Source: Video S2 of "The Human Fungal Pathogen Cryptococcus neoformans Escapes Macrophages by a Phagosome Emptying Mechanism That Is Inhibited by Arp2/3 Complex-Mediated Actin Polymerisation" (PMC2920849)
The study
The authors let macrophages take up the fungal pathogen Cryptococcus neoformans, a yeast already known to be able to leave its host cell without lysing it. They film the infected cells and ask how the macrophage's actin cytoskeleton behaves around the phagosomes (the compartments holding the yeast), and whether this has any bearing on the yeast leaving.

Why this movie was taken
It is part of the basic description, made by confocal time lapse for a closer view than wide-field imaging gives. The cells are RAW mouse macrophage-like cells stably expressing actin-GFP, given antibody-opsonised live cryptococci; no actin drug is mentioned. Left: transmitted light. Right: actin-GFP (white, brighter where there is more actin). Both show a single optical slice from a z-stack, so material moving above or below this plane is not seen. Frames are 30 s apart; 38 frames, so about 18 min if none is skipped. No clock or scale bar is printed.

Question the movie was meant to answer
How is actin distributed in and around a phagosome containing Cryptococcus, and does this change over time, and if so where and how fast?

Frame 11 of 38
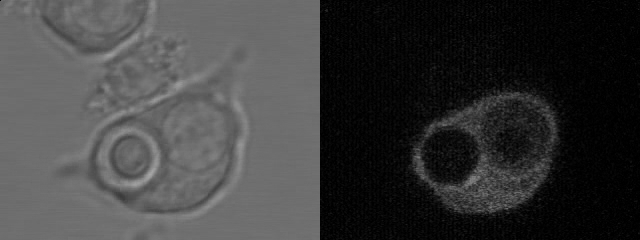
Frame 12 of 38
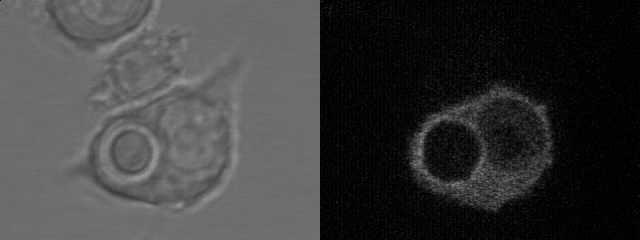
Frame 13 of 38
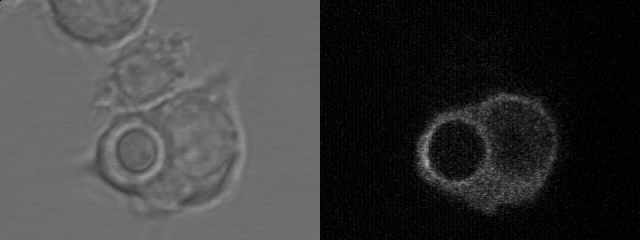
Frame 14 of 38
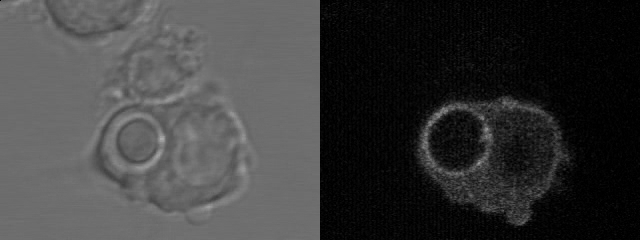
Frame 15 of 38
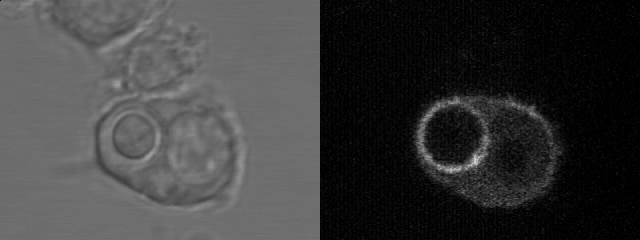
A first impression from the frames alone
The phagosome enlarges in one step about 90 s before its actin shell forms. Seen: between frames 10 and 11 the halo and the actin-free hole both widen while the yeast's outline, nucleus and neighbouring debris barely change. A small deep-side arc appears in the same frame, and a near-complete shell only by frame 14. Inference: swelling, through fluid entry, membrane fusion or a leak, may trigger assembly rather than result from it. This would make actin flashing a response to membrane stress. A focal shift could exaggerate the step, but it changes both channels with little change in the yeast.

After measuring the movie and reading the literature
Yeast compartment swells suddenly before actin coats it
In one filmed macrophage, the compartment holding the yeast widened by about 25-40% within 30 seconds and most of its actin shell arrived one and a half to two minutes later; whether this order is general, and whether the widening causes the shell, is untested.

What cannot be shown comes first. Nothing here tests cause: there is no osmotic swelling, no membrane marker and no raw z-stack, and the order of events was timed in one phagosome only.

In that phagosome the observation holds. Between frames 10 and 11 the actin-free hole widens from 19.5 to 27.5 px in radius, or about 25-30% over the preceding plateau, at every threshold tried. Transmitted light shows the same step independently: the halo's outer edge moves from 31 to 37.5 px while the yeast's ring moves half a pixel, and nucleus and cell area stay put. The hole also grew in frames 4-5 without a shell, so radius in one slice is fallible; the halo did not step then. Depth sections in Figure 1E look larger too, by eye.

Most actin comes later. On the nucleus-facing side, rim actin stays near 1.4 times cytoplasm in frames 11-13, then reaches 2.0 in frame 14 and 2.5 in frame 16. A faint rise starts in the swelling frame, at a level also seen earlier without a shell. The rendered stack shows no earlier bright shell.

Repetition is thin. In S9 the dextran-filled lumen grows from 8 to 11 px across dextran loss and flash, but at 2 min per frame. S1 changes little, 14.3 to 14.8 px, with a bulge. In S4 tracking failed, and the frames measured contain no comparable step. Dextran-retaining phagosomes in S7 drift by up to 19% over two frames, so they are not a clean negative control.

I tried to learn from S9 whether early dextran fading is dilution or leak. The result depends on colour channel, and the dextran image tracks actin elsewhere in the field (r about 0.7). The test is inconclusive and I do not use it.

The paper already proposes permeabilisation as the stimulus. A leak that lets in water, with actin as a parallel response, needs nothing beyond that and is my preferred single mechanism; compartment fusion, or stretch as trigger, remain possible. Actin-driven widening is unlikely in this event.

The text never mentions phagosome size around flashes, although Figures 1E and 5D display it. No prior report turned up in six searches of open abstracts. What remains new is a size step and its timing in one event. Rapid three-dimensional imaging of many flashes with dextran, plus osmotic swelling, would decide.

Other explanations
1. Leak, then osmotic swelling and actin as parallel consequences (published trigger plus water entry): about 0.45. Fits the main movie and S9; leak not imaged in the main cell.
2. Stretch itself triggers actin: about 0.15. Fits the order in 1 event; against: no large step in S1 or in S4 frames 1-5; no perturbation.
3. Fusion with another compartment adding fluid and membrane: about 0.2. A bulge is seen in S1; no fusing vesicle seen in the main movie.
4. Focal shift or movement through the slice: about 0.12. For: hole growth in frames 4-5 without a flash and yeast-ring drift. Against: a 6.5 px halo-edge step with 0.5 px in the yeast ring; depth sections.
5. Actin drives the widening: about 0.05. Against: step complete before most actin, and the hole shrinks slightly (27.8 to about 25 px) as the shell builds; a faint early rise keeps it from zero.

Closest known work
Nearest opened: PMC2920849 (source): same cell and flash, with permeabilisation as trigger and, citing Listeria work, mechanical membrane disruption as a possible trigger. What is left as new is only the size step and its timing in one event. PMC5900056 (opened by keyword): Cryptococcus in Dictyostelium, cites phagosome permeabilisation; passages returned say nothing on swelling before actin. Not opened, abstract openings only: PMC10581180 (Candida phagosome expands slowly with hyphae, actin around it), PMC1988836 (vacuoles in Cryptococcus-infected macrophages), PMC5432432 (phagosome spaciousness and integrity in tuberculosis). The Listeria and bead flash papers were known only through the source paper.

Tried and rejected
Dilution before leak in S9 is withdrawn as evidence. Integrated signal looked conserved (26997 to 29219), but a fixed-centre repeat gave 29445 to 28451 by mean, 38210 to 31894 in green and 48033 to 52240 in blue (r<13), so the answer depends on the colour channel, and possible bleed-through from the bright actin disc would account for a sizeable part of frame 9. S9 phase-ring tracking was unreliable for size. S4 tracking failed. S3-to-main correlation favoured a 2-3 frame lag, only one of which a duplicated frame explains, so S3 serves only to exclude an earlier bright shell. Six literature searches, open titles and abstracts only.

